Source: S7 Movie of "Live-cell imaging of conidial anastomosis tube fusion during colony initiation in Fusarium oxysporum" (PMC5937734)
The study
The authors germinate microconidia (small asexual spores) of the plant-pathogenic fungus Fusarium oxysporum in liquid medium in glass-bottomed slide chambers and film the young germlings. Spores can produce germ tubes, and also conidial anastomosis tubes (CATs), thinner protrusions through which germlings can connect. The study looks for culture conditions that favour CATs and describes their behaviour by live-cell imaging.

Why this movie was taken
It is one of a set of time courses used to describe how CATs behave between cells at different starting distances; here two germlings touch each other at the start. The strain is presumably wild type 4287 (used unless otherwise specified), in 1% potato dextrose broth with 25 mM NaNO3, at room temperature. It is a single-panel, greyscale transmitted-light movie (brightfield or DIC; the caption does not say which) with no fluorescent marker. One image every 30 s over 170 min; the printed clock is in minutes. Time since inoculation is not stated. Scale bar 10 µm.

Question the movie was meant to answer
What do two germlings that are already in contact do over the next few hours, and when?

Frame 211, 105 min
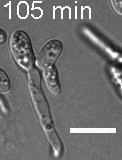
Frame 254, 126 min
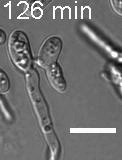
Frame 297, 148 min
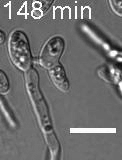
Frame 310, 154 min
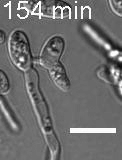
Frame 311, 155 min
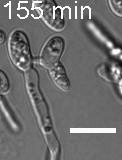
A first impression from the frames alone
The tube inclusion parks while the link forms and lengthens, then moves again after the link stops growing. In the frames, the inclusion creeps tipward until about 97-105 min, then stays almost fixed until about 150-154 min, and then travels roughly 2 µm by 170 min. The stationary period brackets the opening of the gap (about 112-118 min) and the lengthening of the link (to about 140 min). The notes describe the final run but not this pause and restart. Inference: if the larger germling helps build the link, cytoskeletal transport toward the old tip could be reduced while a second polarity site is active and restored afterwards. A mechanical alternative is strong: the inclusion is parked at the start of the tube's bend and may have been held there until it changed shape. One cell cannot separate these, and resumption lags the link's plateau by more than 10 min.

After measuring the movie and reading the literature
Tube droplet parks and restarts, link or not
In a fungal germling touching a partner, a dark droplet in its germ tube stops for about 46 minutes and then moves tipward again, but only 1 of 4 such stops measured in two germlings fell while a link was lengthening, so the stop cannot be tied to the link.

What could not be tested comes first. The tube tip leaves the frame at about frame 210, no second touching pair could be tracked, and nothing is labelled. Any cause is therefore untested.

A dark round inclusion travels down the larger germling's tube. The first reader saw it stop while the link to the partner formed and lengthened, then move again. The stop and the restart are real. Tracked in all frames and checked by overlay and by kymograph, it slows from about 3 µm/h to near zero at frame 220 (about 110 min) and restarts at frames 312-318 (155-158 min), then covers 2.2-2.5 µm. Drift does not explain this.

The timing partly favours the first reader. The gap lengthens from 0.65 to 1.96 µm between about frames 220 and 280, inside the pause, and the rates of link and inclusion correlate at -0.63. That number rests on overlapping windows and on one stop and one run. The inclusion also stays parked for 17-20 min after the link stops lengthening.

The counts go the other way. An earlier standstill at 64-85 min was missed; the gap was flat then. In S2, one germling without a visible link has two inclusions that also stop and run: one is still for about 100 min and then moves 2.8 µm; the other moves 0.2 µm in 58 min and then 1.6 µm in 17 min (partly under a drawn circle). So 1 of 4 clear standstills, in 2 germlings, coincided with a lengthening link. The S2 germling was chosen because its inclusions were visible, and an ungerminated spore lies against it.

My reading is ordinary intermittent displacement of a droplet behind the organelle-poor tip zone. Similar bodies are lipid droplets in the source paper, and growing tips lack them; identity here is inferred. Following the tip is loose: during the earlier standstill the tip still grew at 2.1 µm/h. Ustilago lipid droplets likewise mostly jiggle, with rare runs and a drift to the growing end.

A mechanical hold remains a serious rival for this pause. The inclusion parks where the tube narrows from 14 to 12 px before the bend, but the outline does not change by more than 1-2 px at restart. A neighbouring hypha jumps at frames 310-312, just before the restart, perhaps by chance.

The passages and figures I read report no such pause. It is unreported but ordinary, and the link interpretation is not supported.

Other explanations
1. Link building diverts transport from the old tip (first reader), about 8%. For: the lengthening (112-139 min) lies inside the pause, and the rates correlate at -0.63. Against: 3 of 4 standstills have no lengthening link; inclusion stays parked 17-20 min after the link plateau. Not excluded.
2. Mechanical hold, about 20% as main cause of this pause. For: it parks at y about 128 px, where the tube outline is 14 px wide, just before a 12 px stretch at y 132-140 leading into the bend (frames 300-311). Against: the outline differs by at most 1-2 px between before, at and after restart, so no release by shape change is seen; the earlier standstill at y about 121 px has 13-15 px ahead, no such narrowing. One outlier at y 132 after restart is contamination from the scale bar or background.
3. Outside disturbance, about 3%. For: a neighbouring hypha jumps at frames 310-312, 0-3 min before restart. Against: frame 311 is not a top-ranked change in the left spore, large spore, tube or background. One coincidence.
4. Tracking, drift or refocus artefact, about 1%. Two references agree; sharpness at frames 308-316 is steady.

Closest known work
Nearest: PMC4895713 (passages opened). In Ustilago maydis about 95% of peroxisomes and lipid droplets show diffusive motion, with rare directed runs and an actin/myosin-5 drift to the growing end. Same: intermittent motion and slow tipward drift. Differs: other species, no fusion, much faster time scale. Left as new: only that one F. oxysporum inclusion shows long stops in a linking germling.
PMC5937734 (passages opened): same cells; droplets absent from growing tips and passing through links; no pause timing.
PMC13075794 (passages opened): growth arrest on contact in Neurospora fusion; cites pulsed tip growth in Arthrobotrys flagrans, not detected in Neurospora. Differs: fusing tips, not an inclusion in an old tube.
PMC8780837 (passages opened): calcium affects germ tubes and fusion differently in F. oxysporum; no organelle pause in passages seen.
PMC8306183 (not opened; abstract opening only): germ tube v. CAT requirements in Colletotrichum.

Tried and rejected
Drift: pause and run survive two references. First registration script failed on an argument and was rewritten. Splice or refocus: no repeated frames, no top-ranked change at 311-318. Tip during the pause: cannot be measured. A constant-distance tip-following account: weakened, tip kept growing in the earlier standstill. Link-rate correlation: -0.63, reported though against my reading. Shape change at restart: none beyond 1-2 px. S2 tube inclusion: point tracker lost at the drawn circle, replaced by a circle-filled kymograph, uncertain near 96, 150 and after 230 min. A third S2 germling was too crowded. S12: viewed at three frames; 3-min interval, other fusions, no touching pair followed. S6: viewed, not tracked.

